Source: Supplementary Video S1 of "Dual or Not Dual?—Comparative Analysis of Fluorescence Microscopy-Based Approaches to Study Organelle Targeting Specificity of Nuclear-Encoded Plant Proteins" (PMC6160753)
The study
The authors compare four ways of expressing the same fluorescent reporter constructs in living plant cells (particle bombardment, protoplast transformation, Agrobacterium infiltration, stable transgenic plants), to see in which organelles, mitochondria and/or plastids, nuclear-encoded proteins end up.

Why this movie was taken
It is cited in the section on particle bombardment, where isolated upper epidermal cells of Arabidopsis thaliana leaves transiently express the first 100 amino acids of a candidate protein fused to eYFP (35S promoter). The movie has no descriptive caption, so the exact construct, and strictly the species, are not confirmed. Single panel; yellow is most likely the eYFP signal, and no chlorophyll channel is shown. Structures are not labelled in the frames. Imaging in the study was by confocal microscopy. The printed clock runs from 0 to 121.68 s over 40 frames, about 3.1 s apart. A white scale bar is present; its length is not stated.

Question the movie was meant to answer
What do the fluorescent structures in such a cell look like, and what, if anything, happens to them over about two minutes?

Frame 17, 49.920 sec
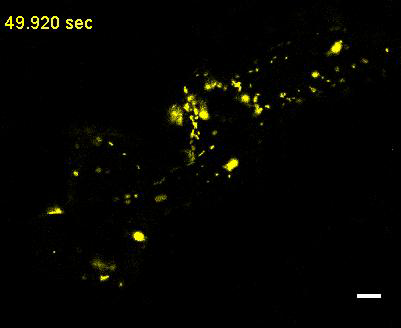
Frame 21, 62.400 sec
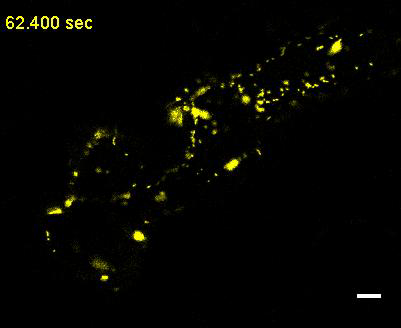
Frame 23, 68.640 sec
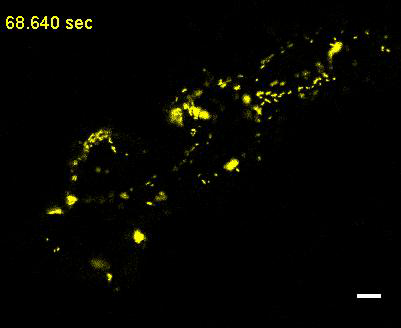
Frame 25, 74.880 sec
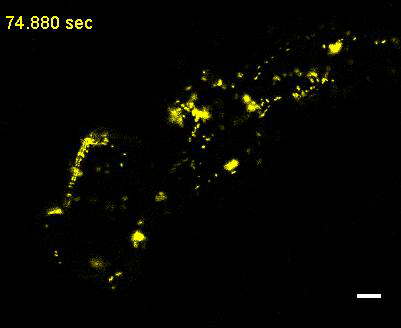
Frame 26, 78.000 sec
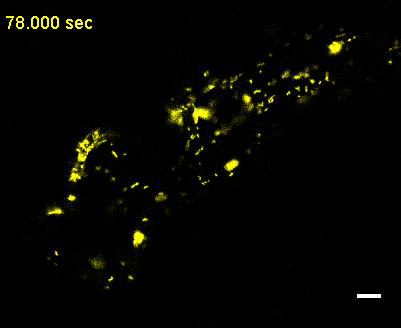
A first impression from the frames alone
Two successive trains of small organelles seem to use the same long route, about 45-50 s apart. Seen: a chain leaves the central crowd at 43.7-49.9 s, faint elements mark the mid-cell slant at 49.9-53.0 s, a faint line crosses toward the wedge at about 56-68 s, and an element beside the wedge is bright at 62-68 s. A similar order recurs: kinked chain at 87.4 s, mid-cell file at 99.8-109.2 s, a smear crossing at 112-118 s, and a bright element beside the wedge again at 115-121 s. The notes treat these as separate events. Known: plant mitochondria move along actin with myosin XI. Inference: one relay route carries organelles in pulses from the central region to the lower lobe, so the lobe burst may be the delivery of the first train. Two passages cannot establish a period.

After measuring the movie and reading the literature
Two bursts of traffic along one strand
In one leaf cell, small fluorescent bodies (probably mitochondria) filled the same curved path twice, about 40 seconds apart, but one-way travel along it was not proved, some bodies drifted the other way, and a later build-up in a side lobe spread in the wrong direction to be their simple arrival.

What fails comes first. The first reader proposed two trains of small organelles moving from a central crowd along one long route to a wedge-shaped body, the first of them filling the lower lobe. No organelle can be followed along the route at 3.1 s per frame. The claimed direction is not significantly better than its reverse in either passage. The longest steady track in the mid route in frames 26-40 runs backward, toward the crowd (10 frames, p=0.03). And the lobe's arch fills from its top toward the wedge, the opposite of filling from the wedge; the visible line also carried too little signal to supply it, although supply from outside the focal plane is untested.

What stands is narrower. In this one cell the same thin path was busy twice. It carried almost no moving signal for the first 37 s; its chain then peaked near frames 18 and 31, and its mid line was occupied in frames 18-24 and 36-38 and nearly empty between. The spells are 36-46 s apart. Activity slopes along the path more than block-shifted data in 2 of 2 windows, against 1 of 8 on four other paths. The path was drawn after seeing the movie, so this is optimistic, and cutting it at random weakens the order, most of all in the first spell. No drift or repeated frames were found, but several plastids brighten after about frame 20-22, so a small focus change cannot be excluded.

The best explanation is ordinary: intermittent, probably two-way, movement of mitochondria along a lasting cytoplasmic strand (about 65%). Mitochondrial identity, actin and end-to-end travel are inferred. If the bar is 10 um, the slopes are about 2-7 um/s, within the range for root-hair mitochondria. The chief rival is local bursts that fall in order by chance (about 20%).

The source paper uses the movie only to say that mitochondria are highly mobile and can mask faint plastids. All six figures and S1-S6 are static localisation images. The nearest known result is two-way movement of mitochondria on shared actin tracks in root hairs; intermittent linear runs are known in leaf epidermis. What is left as new is small: two busy spells on one route in one leaf cell. They cannot establish pulsing. Faster imaging with photoactivation in the crowd would decide it.

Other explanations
1. Independent local bursts in neighbouring segments that fall in order by chance (about 20%). For: pass 1 order weak under random cuts; backward track; junction in pass 2 could be fed down the lobe flank (arch streak); the lower rim also scores in 1 of 2 windows. Against: route scores in 2 of 2 windows and most other paths do not.
2. Focus change or a strand moving in and out of the plane (about 12%). For: single plane inferred, dim blurred mid line, plastids brighten after f20-22. Against: plastids mostly steady in the first part of pass 1; beads change position between frames.
3. Display or compression artefact (under 2%). Against: no repeats, no xy shift, discrete beads.
4. True periodic pulsing from the centre (about 2%). Two passages cannot show a period.
Separate question, lobe burst delivered by train 1 through the wedge junction (about 10%). For: junction bright in f19-24 before the lobe fills. Against: top-to-wedge filling and too little visible flux; supply from outside the plane is untested.

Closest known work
Nearest: PMC3953408 (opened, passages): circular F-actin bundles give a track for turnaround and two-way mitochondrial movement in Arabidopsis root hairs. Same: shared track used in both directions. Differs: root hair, actin imaged, no repeated busy spells reported in the passages read. What is left as new: two busy spells on one leaf-cell route, a small descriptive point.
PMC2694364 (opened, passages): root-hair mitochondria move by myosin on actin at up to about 10 um/s, with pauses; direction stays the same on a given filament. Same: long fast runs. Differs: single-organelle tracks, root hair.
PMC13680970 (opened, passages): N. benthamiana leaf epidermis; organelles spend only 2-7% of time in linear motion; fast mitochondria can affect others, probably through actin bundling. Differs: no route-level spells.
PMC13012880 (opened, passages): large-scale tracking in leaf epidermis and mesophyll. Differs: no trains.
PMC8136767 (opened, passages): hypocotyl mitochondria, ballistic and diffusive. Differs: encounter networks, not routes.
PMC2504477 (abstract only): myosin-labelled F-actin coincides with fast organelle streaming.

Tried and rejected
Lag-1 displacement per segment: recovers a synthetic train but is mostly undecided in real data because 3.1 s is too coarse; f29-35 in the slant favours backward (0.37 against 0.07). Station cross-correlation: chain, mid line and junction do not beat circular shifts; lobe stations do, with the top leading the bottom (lags 7, 8, 9). Six-station order: strong, but stations were chosen after seeing the movie; random cuts are weaker. Slope test on four control paths: 1 of 8 windows passes. Flux budget: only suggestive, since the display is saturated and the mid line may be out of focus. Lobe direction in f27-40: undecided. Cannot be run here: photoactivation, faster imaging, z-stacks, actin label, other cells.

